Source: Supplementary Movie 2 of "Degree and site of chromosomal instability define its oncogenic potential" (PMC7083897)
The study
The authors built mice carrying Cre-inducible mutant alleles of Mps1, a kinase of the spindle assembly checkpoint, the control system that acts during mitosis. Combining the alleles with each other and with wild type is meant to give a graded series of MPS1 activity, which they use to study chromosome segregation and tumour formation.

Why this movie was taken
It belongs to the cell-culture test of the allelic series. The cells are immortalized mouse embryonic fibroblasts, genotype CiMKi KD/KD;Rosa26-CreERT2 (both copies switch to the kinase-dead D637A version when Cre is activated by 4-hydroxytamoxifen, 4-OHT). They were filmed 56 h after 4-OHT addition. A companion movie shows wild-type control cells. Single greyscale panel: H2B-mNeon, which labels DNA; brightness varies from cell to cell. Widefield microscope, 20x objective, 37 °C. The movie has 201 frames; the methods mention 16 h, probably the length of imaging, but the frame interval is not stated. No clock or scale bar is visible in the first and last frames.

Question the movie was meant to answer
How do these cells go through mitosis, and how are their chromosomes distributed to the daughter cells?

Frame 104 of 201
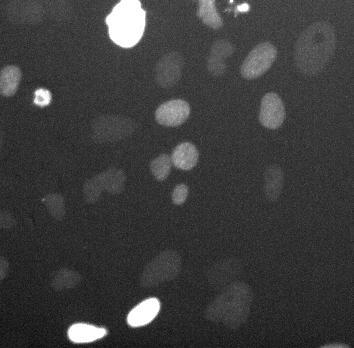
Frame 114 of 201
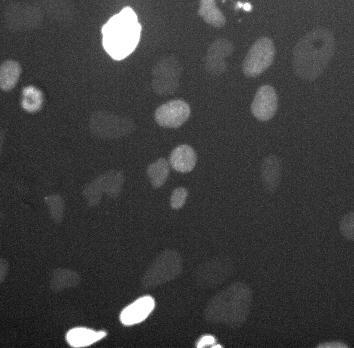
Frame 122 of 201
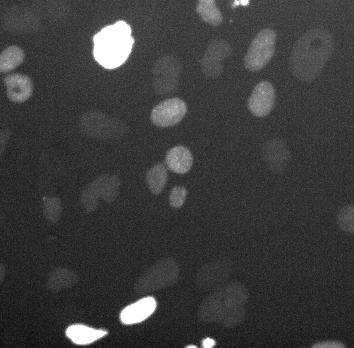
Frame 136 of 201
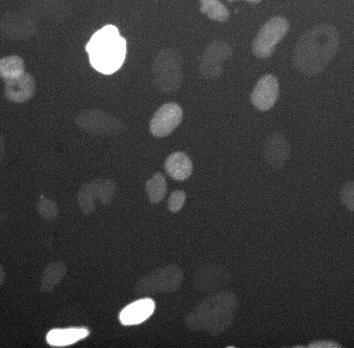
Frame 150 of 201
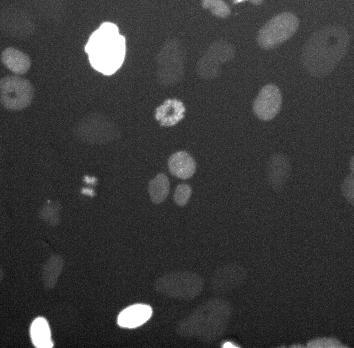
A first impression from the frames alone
Mitotic ring becomes a long-lived doughnut-shaped interphase nucleus. Seen: the rosette opens to a C by 109, is a thick ring at 114, and keeps a dark centre to 201 while the nucleus enlarges. The opening looks smaller relative to the nucleus late on, and more slit-like at 189-201, so it may be slowly narrowing. Inference: an envelope sealed around chromosomes encircling a pole or spindle axis, making a hole that passes through the nucleus; a centrosome or microtubules could keep it open. The other single-nucleus exit yields an ordinary oval, so failed separation alone does not set this shape. Doughnut nuclei have been described under other perturbations; the direct mitotic origin on film is the useful part.

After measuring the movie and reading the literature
Undivided mitotic cell keeps a nuclear hole
In one mouse cell with a disabled division checkpoint, the chromosomes failed to separate and rebuilt a single nucleus with a dark central spot that lasted to the end of the film; doughnut-shaped nuclei like this have already been reported after other faulty mitoses.

First, the limits. This is one cell. Whether the hole passes through the nucleus, is lined by envelope, or holds a centrosome cannot be tested with one DNA colour in one plane.

The observation holds with one correction. The upper-left MPS1 kinase-dead fibroblast has a nucleus without a distinct hole before mitosis. Its chromosomes form a ring at frames 98-101, collapse into a compact mass with no visible hole at 102-104, then open as a C at 105-109 and close to a thick ring by 110-114. So the mitotic ring is not followed without a break. Total H2B signal is about 46-48k before and 48-52k after, in one object: the chromatin was not divided.

The dark centre then lasts to frame 201. In 74 of 74 measured frames from 121 on its depth is 0.44-0.79, where 1 is background. Its area stays at 34-46 pixels and is 43 at both ends, so it does not narrow; the nucleus grows round it.

Shape is not set by failed separation alone. A second undivided cell, with H2B conserved, never exceeds 0.32 by the same measure. My earlier comparison used a weaker measure that overlapped between the two cells; the repeat supports the difference. One of two clear undivided exits therefore makes a lasting hole.

What the hole is remains open. Its growth from a notch in condensed chromatin favours a torus formed round something, perhaps a spindle pole. Against that, wild-type nuclei gain spots of 0.5-0.8 during interphase, one of them transient, and an upper-right mutant nucleus of unseen origin has an even darker spot from frame 1. Nucleoli look like holes in H2B images. I give a torus about 60%, a nucleolus 22%, a pit 14%.

The source paper scores time in mitosis and missegregation for this experiment (Fig. 1c, d). Neither the text read nor the three supplements searched mention ring nuclei or the fate of undivided cells; supplementary figures were unavailable. The phenomenon is known: excess TPX2 gives doughnut nuclei filmed from telophase, with centrosomes, Golgi and microtubules in a lamin-lined hole, and that paper cites earlier cases after missegregation and slippage. Toroidal nuclei are a named marker of chromosomal instability, and MPS1 depletion is known to leave single undivided daughters. A mitotic origin on film is thus not new. What is left is one example in an MPS1 mutant with a constant-sized hole.

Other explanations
(1) Nucleolus or nucleolar cluster at the ring centre, about 22%. SEEN for: spots without an observed ring mitosis reach 0.5-0.6 and up to 0.79 in wild type, 0.43-0.57 in cell 2's mother, and 0.80-0.92 in the upper-right mutant nucleus, present from frame 1. Nucleoli are routinely read as holes in H2B images (PMC7408173). Mouse nucleolar DNA near centromeres could gather at the inner rim (established knowledge/inference). Against: notch visible at 105-109, while chromatin is condensed. UNTESTED: nucleolar marker.
(2) One-sided deep pit or overlying object, about 14%. For: a wild-type spot appears between 185 and 188 and is gone by 200. Against: this one lasts over 80 frames. UNTESTED: z-stack.
(3) Two daughter nuclei stacked along the optical axis, about 3%. For: same total H2B. Against: no second nucleus ever slides out.
(4) Focus, saturation or repeated-frame artefact, about 1%. Against; neighbours in the same frames show no such spot.

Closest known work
Nearest opened: PMC7072206, excess TPX2 in RPE-1 cells. Same: DNA time-lapse shows decondensing chromosomes in a doughnut at late telophase and doughnut nuclei persist after mitosis; centrosomes, Golgi and microtubules in the hole, lamin B1 lining it. It also cites earlier examples after centrosome defects, missegregation and mitotic slippage with polyploidy. Differs: TPX2, mostly completed divisions.
PMC10822581 (opened): toroidal nucleus as a chromosomal-instability biomarker with a cytosolic void; cites the present source paper only for general background.
PMC4808040 (passages): MPS1 depletion gives aborted divisions with one genome-doubled daughter; keyword search found no doughnut.
PMC10298490 (passages): cites post-mitotic toroidal nuclei in human cells. PMC7408173 (passages): nucleoli seen as H2B holes.
Could not open: PMC8032240 (Almacellas 2021), and Verstraeten 2011 (PNAS) at the id I guessed.
Left as new: one continuous film of one undivided MPS1 kinase-dead fibroblast whose hole keeps its area for over 80 frames.

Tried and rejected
CORRECTION to my first version: I said the call-37 measure would have detected a hole in cell 2 because it gave 0.56-0.93 in the target. Those values were the prometaphase ring; at exit the same measure gave only 0.12-0.33 in the target, overlapping cell 2 (-0.02 to 0.16). That comparison was weak. A check repeats it with one method on both: target 0.44-0.79 at 121-201 against at most 0.32 in cell 2 at 46-159, so the difference stands.
A third cell leaving as one bilobed mass also has no lasting hole (medians 0.08, 0.19; max 0.34; frames 166-201). Not counted, because two touching daughters were not excluded.
Discarded: first tracker, which left the nucleus; hole areas before frame 131 in a check, which leaked; mis-seeded wild-type readings (352, 364). Slow closure: tested, rejected. Dark-spot depth as proof of a through-hole: rejected. Wild-type divisions were not all followed, so absence there is weak evidence.

